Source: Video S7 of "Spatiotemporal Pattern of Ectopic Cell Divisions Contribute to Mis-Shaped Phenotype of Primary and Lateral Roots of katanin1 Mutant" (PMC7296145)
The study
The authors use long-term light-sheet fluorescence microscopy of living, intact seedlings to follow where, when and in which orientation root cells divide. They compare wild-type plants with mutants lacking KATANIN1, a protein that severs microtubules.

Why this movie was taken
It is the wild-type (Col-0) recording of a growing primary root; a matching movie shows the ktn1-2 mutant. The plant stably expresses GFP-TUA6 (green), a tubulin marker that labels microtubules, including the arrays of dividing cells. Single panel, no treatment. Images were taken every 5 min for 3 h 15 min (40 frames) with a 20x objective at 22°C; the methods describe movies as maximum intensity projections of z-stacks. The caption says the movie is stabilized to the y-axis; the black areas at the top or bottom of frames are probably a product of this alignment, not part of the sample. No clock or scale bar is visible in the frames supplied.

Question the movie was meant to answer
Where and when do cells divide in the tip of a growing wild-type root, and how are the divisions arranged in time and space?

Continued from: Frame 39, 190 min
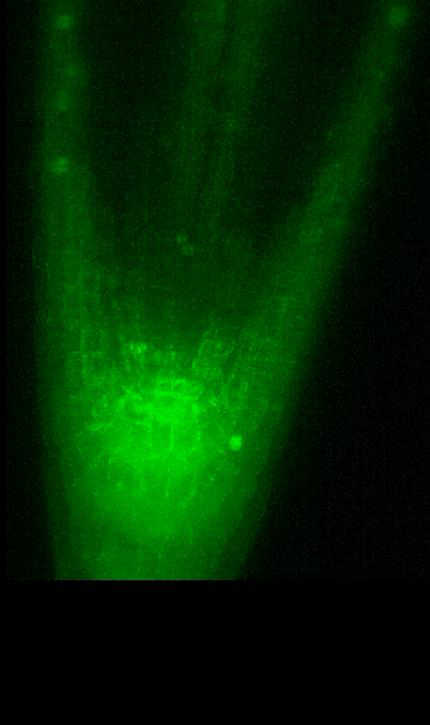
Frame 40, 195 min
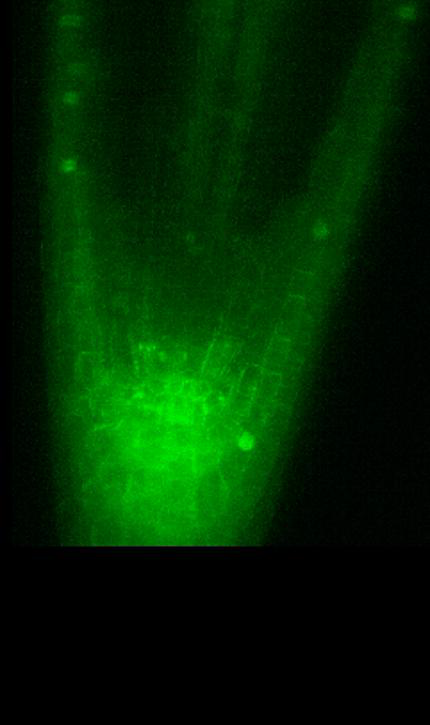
The cell beside the columella, probably in the lateral root cap, is still in mitosis as the recording ends. Its tubulin body becomes larger and rounder, with a slight point shootward, but forms no plate. This fits a spindle enlarging or turning, or an early phragmoplast seen obliquely, so the transverse division I expected remains unproven.

In the meristem, a compact body appears in one flank where only diffuse tubulin lay at 190 min, probably an outer cell entering mitosis. In the opposite flank, several compact arrays lie at intervals along the outer tissue. The cell that had probably formed a spindle by 185 min now holds a block slightly wider across the root than along it, perhaps a young phragmoplast, and the most shootward array flattens into a transverse bar. The two central spots fade without separating, weakening the late-division reading.

Over the whole movie, probable divisions are scattered and staggered, from the columella initials and lateral root cap at the tip to outer meristem cells more than 200 µm from it. Most readable ones are transverse, lengthening files, with one probable longitudinal division. Overlapping layers and shifting depth prevent a reliable count.

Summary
The root tip makes new cells around the quiescent centre and in the meristem shootward of it, while elongating cells still farther shootward probably push it forward by about 9–11 µm every 5 min, since landmarks near the tip kept nearly constant distances from it. GFP-TUA6 revealed dividing cells as compact microtubule arrays among cortical strands. The brightest tissue is probably the columella root cap; the meristem is the dimmer tissue behind it. An outer meristem cell probably passed from spindle to transverse phragmoplast between 20 and 40 min. From 40 to 65 min, two cells on opposite sides did so almost in step. An outer cell's tubulin ring widened, broke into arcs and vanished between 65 and 90 min, probably a longitudinal division. Cells at the level of the columella initials probably divided transversely from 75 to 100 min and, several together, from 150 to 180 min. Paired spots that kept 5–6 µm apart, probably preprophase bands, preceded spindles or transverse plates in outer cells after 100, 130 and 165 min. At 195 min, arrays remained in the lateral root cap and outer meristem. Root-wide brightness swings were probably from imaging.

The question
The movie answers the question partly. Probable divisions occur throughout the recording, among the columella initials, in a probable lateral root cap cell, and in the meristem to more than 200 µm from the tip. They are staggered, but some cells are active together, as at 45–60 and 155–170 min. Most readable divisions are transverse, lengthening cell files; the best sequences are 40–65, 75–100 and 130–170 min. One probable longitudinal division appears at 65–90 min, but its depth, and so whether it adds a layer, is hidden. The 195 min frame best shows arrays spaced along the flanks. Projection, shifting depth and dim inner tissue prevent reliable counts, and 5 min sampling often leaves stages ambiguous. The movie cannot show what KATANIN1 contributes without the mutant.

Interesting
First, neighbouring cells at the columella initials held mitotic arrays together at 155–165 min. In other work, initials cycle slowly, with a median near two days (PMC6446972), and columella stem cell daughters differentiate without dividing again (PMC4375977), so such coincidence would be unlikely by chance if these cells are initials. Shared ancestry or local cues could explain it, but cell identity and a depth shift leave confidence low. Lineage tracking with nuclear and quiescent-centre markers would test it.

Second, paired edge-on spots did not move apart, whereas phragmoplast spots did, and a spindle appeared midway between one pair at 145 min before a transverse plate at 160 min. Wild-type bands thus seem to predict the division plane (moderate confidence, few cells, overlapping layers). Measuring band, spindle and plate angles in the same cells, in wild type and ktn1-2, would test whether severing maintains that link.

Third, transverse phragmoplasts seemed to form and disappear within about 15–20 min, and the longitudinal one took perhaps 25–30 min. Wall distance could set cytokinesis duration (low confidence, few cells). Imaging every 30–60 s with a cell-plate marker, measuring rim speed and cell size, would test it.

